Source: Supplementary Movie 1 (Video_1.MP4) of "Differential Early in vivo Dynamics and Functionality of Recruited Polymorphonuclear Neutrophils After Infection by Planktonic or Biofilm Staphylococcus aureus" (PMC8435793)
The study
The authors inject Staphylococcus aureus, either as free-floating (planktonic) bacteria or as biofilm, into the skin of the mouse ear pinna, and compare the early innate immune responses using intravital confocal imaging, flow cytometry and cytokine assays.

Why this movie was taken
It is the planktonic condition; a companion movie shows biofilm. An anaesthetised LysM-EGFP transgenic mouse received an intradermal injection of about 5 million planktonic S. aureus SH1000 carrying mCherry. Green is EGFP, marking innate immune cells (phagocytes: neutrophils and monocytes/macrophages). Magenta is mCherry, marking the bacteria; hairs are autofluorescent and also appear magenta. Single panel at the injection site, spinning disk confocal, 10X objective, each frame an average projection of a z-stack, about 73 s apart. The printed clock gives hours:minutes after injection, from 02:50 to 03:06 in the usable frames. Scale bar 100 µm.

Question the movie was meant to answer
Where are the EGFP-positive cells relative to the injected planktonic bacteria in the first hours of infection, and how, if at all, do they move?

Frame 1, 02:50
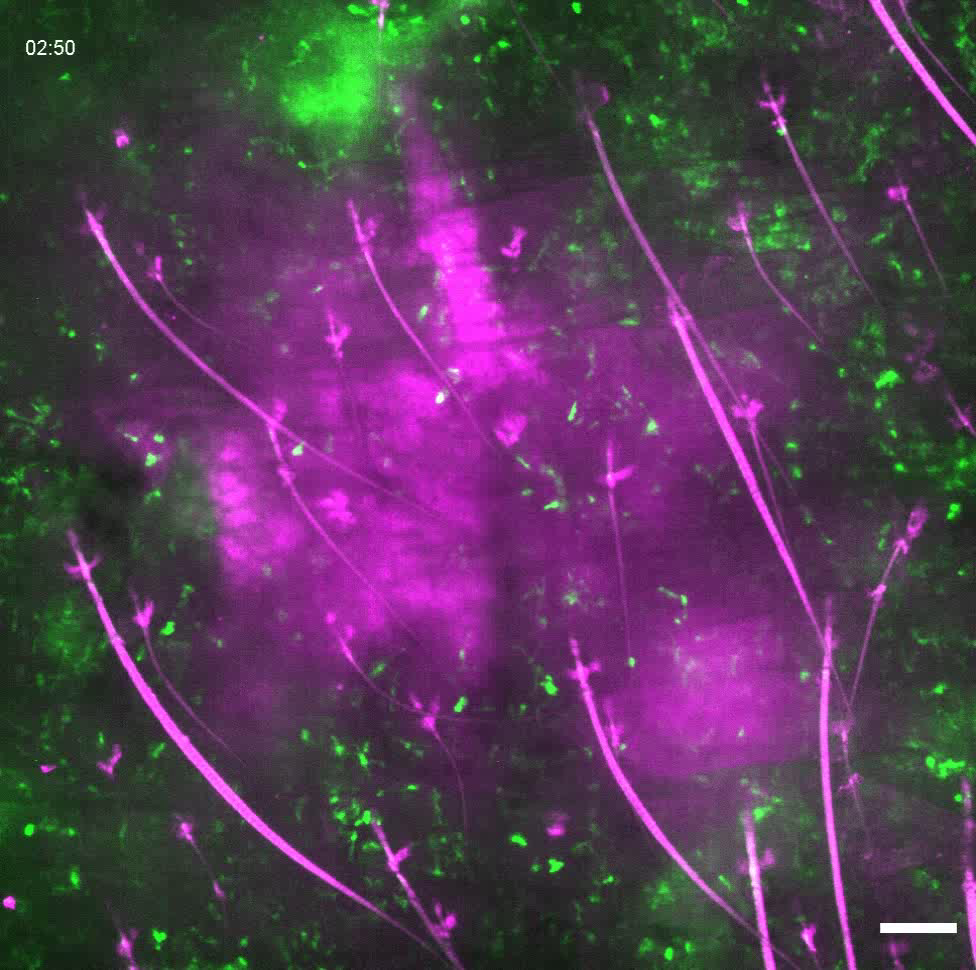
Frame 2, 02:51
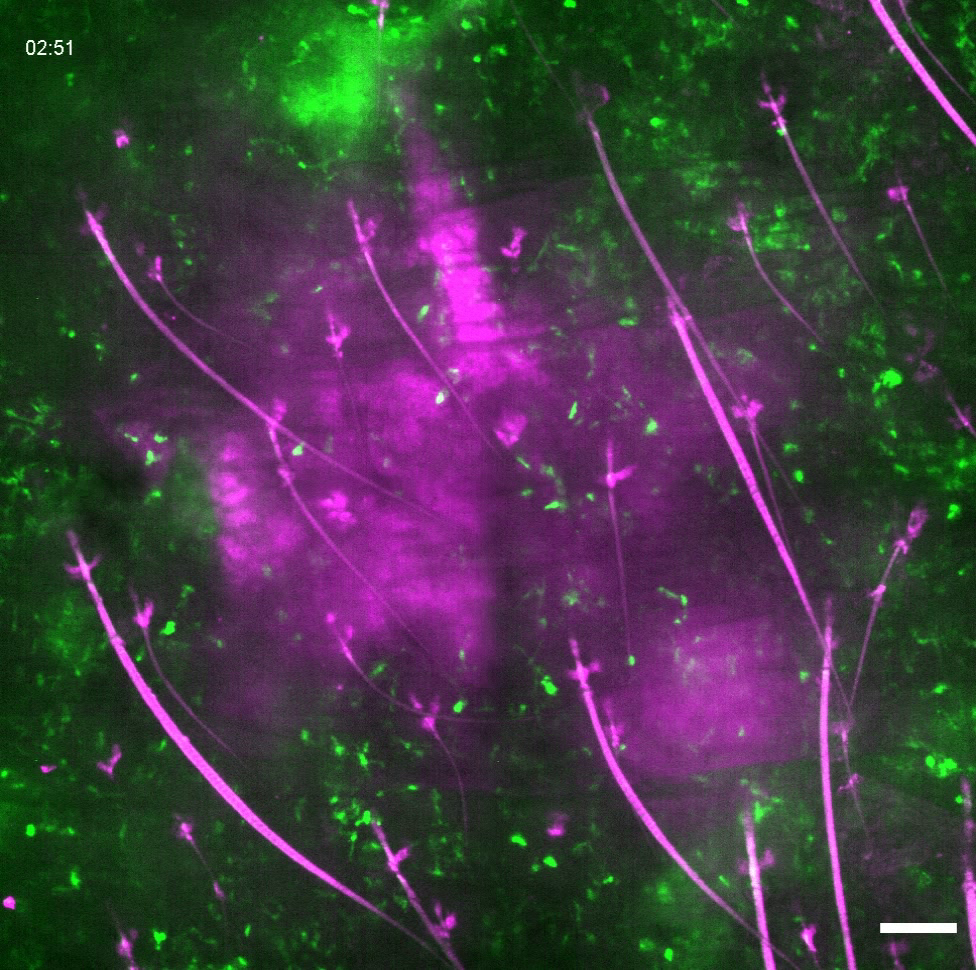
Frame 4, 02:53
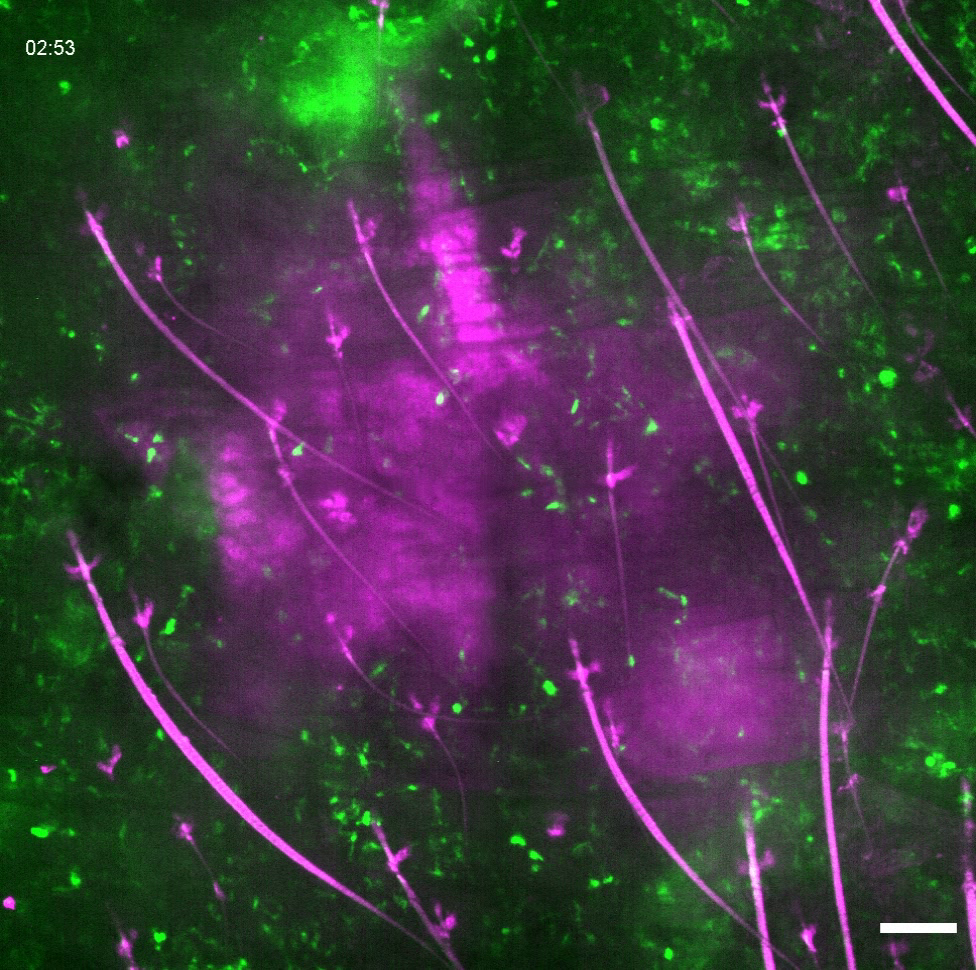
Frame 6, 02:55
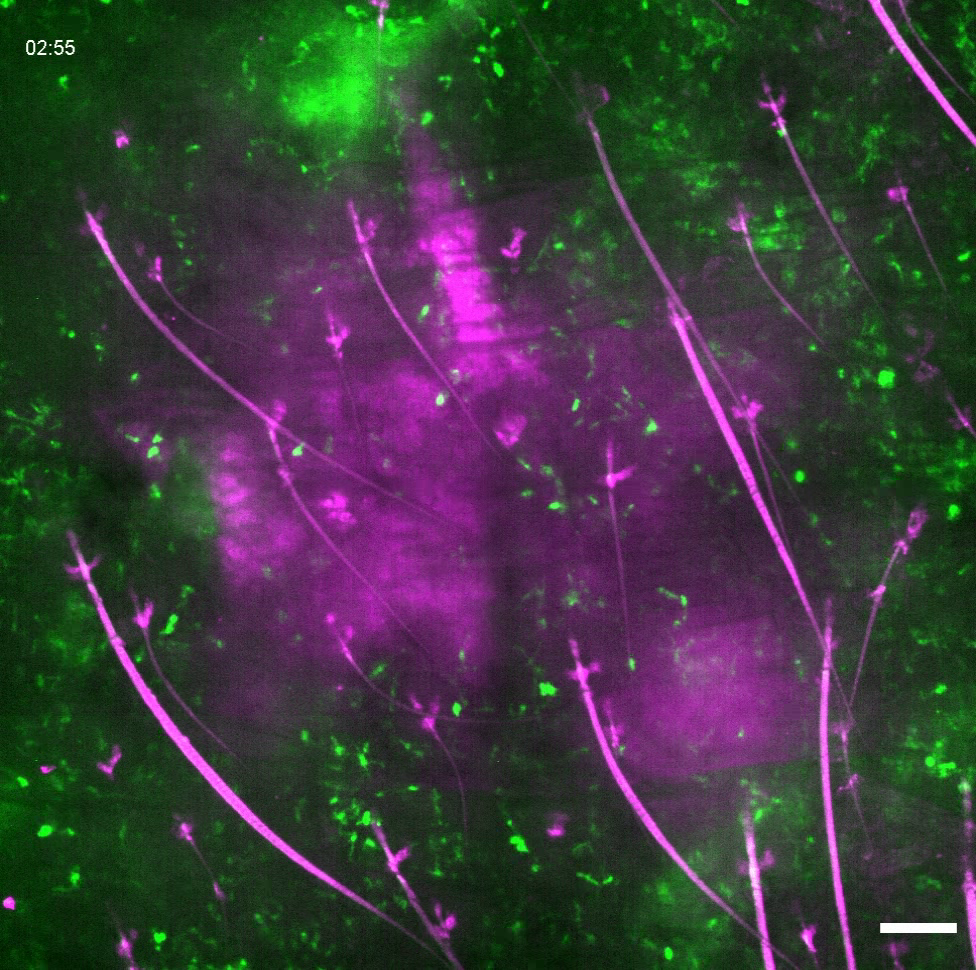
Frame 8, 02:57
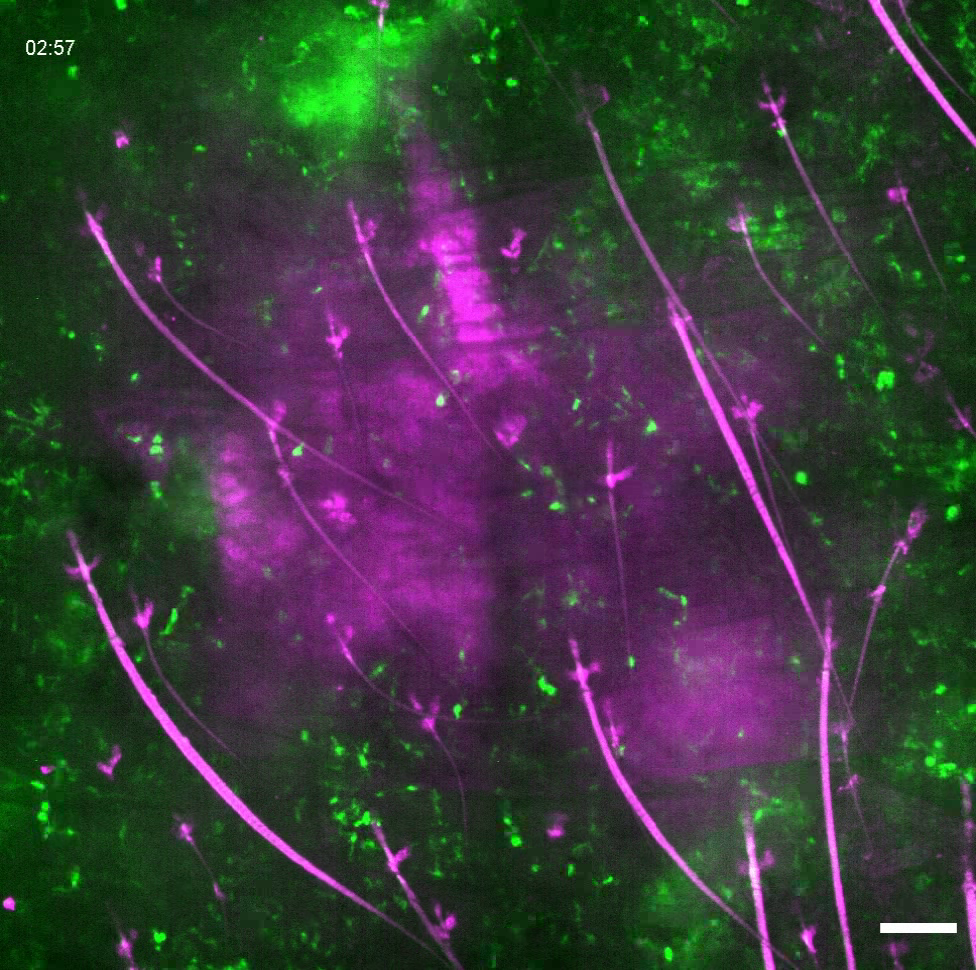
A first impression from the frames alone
The densest phagocyte accumulation sits at the end of the streak, not over the bulk of the bacteria, and does not grow. Frames: the largest EGFP accumulation lies just beyond the tip of the mCherry streak, while the broad deposit holds only scattered cells. The mass keeps its outline and size for sixteen minutes, although at least one cell reaches its edge and another leaves. Established: phagocytes respond to tissue damage as well as bacterial products, and neutrophil swarms can stabilise. Inference: if the streak is the needle track, the mass may mark the puncture wound, so injury rather than bacterial number may set where cells pile up by three hours. A mature swarm, or bacteria hidden beneath dense EGFP, are alternatives. This matters for comparing planktonic bacteria with biofilm, because both conditions share the needle wound.

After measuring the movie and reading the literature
Densest phagocyte glow sits beside the bacteria
Three hours after Staphylococcus aureus was injected into a mouse ear, the brightest patch of immune-cell fluorescence in this one movie lay beside the tip of the bacterial deposit and did not grow over sixteen minutes, and nothing available shows whether the needle wound, the bacteria or local anatomy put it there.

The tests that would settle the cause, a saline or killed-bacteria time-lapse with a marked needle entry point and z-slices, cannot be run on the files supplied. What follows is position and stability in one movie; cause is untested.

In this planktonic field the brightest EGFP patch is not on the bacteria. It is the strongest of 11 haze peaks, 3.9 times the field median against at most 1.74 for the rest, and all 11 lie outside the top fifth of mCherry. The broad deposit is darker in green than the field, and resolved cells become sparser as mCherry rises. The patch does not grow: its integrated signal is 0.985 by frame 10 and 0.94 by the end, with under 2 px of drift. A like measure finds 3 of 3 biofilm-movie patches brightening by 19-48% by frame 10. Slight clipping in early frames is a caveat.

Three corrections matter. The core sits beside the streak's faint tip, about 90 um to its left. The patch is cut by the frame edge. And it is a glow with little cellular texture, so 'phagocyte accumulation' is an inference.

The needle-wound meaning is not supported. The most likely account, at about even odds, is that phagocytes gather in several patches mostly off the densest bacteria, and this is the brightest in view. Four of four further 10X stills show clusters at or off deposit margins. Evidence also runs against this account. With the mass removed, movie 1 shows only a slight rise in haze around the deposit, and in the biofilm movie 3 of 9 peaks lie inside the top-fifth mCherry area and haze correlates positively with mCherry. Whole-ear EGFP at 4-6 h hardly differs from PBS. A follicle- or vessel-linked structure, a swarm over hidden bacteria, and the wound all remain possible.

The source paper prints this field as Figure 3A without discussing the patch. The nearest published case is sand-fly-transmitted Leishmania, where neutrophils swarm at a presumed wound while some parasites lie elsewhere. In needle-injected ears, injury contributed to the one-hour infiltrate and later recruitment depended on infection; the same group saw low recruitment in medium-injected ears. What is left as new is one bright patch whose cause is not shown.

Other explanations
1. Needle-wound mass (first reader), 0.15. For: it lies close to one end of a narrow streak that could be a track, it is a brightness outlier, and needle injury alone recruits neutrophils in mouse ear. Against: no entry point is shown; the core is lateral to the tip; movie 2 has several comparable patches; medium-injected controls showed low recruitment, attributed to injection trauma (PMC6990489); in PMC3280984 the sham response explained the 1 h infiltrate at least in part, and later recruitment depended on infection.
2. Swarm or mature cluster on bacteria or dead cells beneath it, 0.15. For: stable, and a cell parks at its flank. Against: mCherry over it (61 to 32) equals local background (63 to 33), though deep or non-fluorescent bacteria are not excluded.
3. Tissue feature such as follicle or gland autofluorescence, or a vessel, 0.18. For: a hair passes through it, a movie 2 patch encircles a follicle-like ring, the tail runs to the frame edge, and the mass is static with little texture. Against: many follicles in the field have no such glow. The dark PBS mosaics are weak evidence, because the planktonic mosaic is equally dark at 5 h.
4. Display, compression or drift artefact, 0.02: it is in 16 of 16 frames and in the published still.

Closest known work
Nearest: PMC7660907 (opened), ear IVM of sand-fly-transmitted Leishmania. Same: neutrophils swarm at a presumed wound while some deposited parasites lie away from it, which is the first reader's idea already in print. Differs: parasite and vector bite; needle responses there are called more diffuse and short-lived.
PMC6990489 (opened): same group and model; phagocytes throughout planktonic sites, mostly peripheral in biofilm; low control recruitment 'owing to injection trauma'. Differs: no mass beside a streak described.
PMC3280984 (opened): needle injury contributes to the 1 h neutrophil infiltrate in ear dermis; later recruitment depends on infection. Differs: no position relative to a deposit.
PMC4363629 (opened): LysM-EGFP ear, flea-borne Y. pestis; neutrophil recruitment appears to scale with visible bacteria, and needle damage recruits neutrophils.
PMC7717515 (opened): bead-biofilm version; restricted access to bacteria.
PMC7372224 (abstract only): damage-driven swarms form dense clusters.
Left as new: one unexplained bright patch beside one planktonic S. aureus deposit, with no cause shown.

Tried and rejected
A ring around the deposit: my first reading, withdrawn. With the mass removed, movie 1 has only an 8% rise in haze (about 50 to 54), and movie 2 haze peaks at or inside the deposit edge.
Streak fading as clearance: rejected, since red falls in the background too.
Visible bacteria under the mass: no excess red.
Growth hidden by the measure: unlikely, since a like measure finds growth in 3 of 3 movie 2 patches, though early clipping remains and movie 2 sharpness drifts slightly before frame 13.
Testing the paper's infiltration contrast: spot density in the top fifth of mCherry relative to elsewhere was 0.6-0.7 for planktonic and about 1.0 for biofilm in the sharp frames, opposite to the text. Not pressed: one field each, average projections, unresolved haze not counted, detector not validated by hand.
Movie 2 frames 13-16 were not used for growth because sharpness falls.

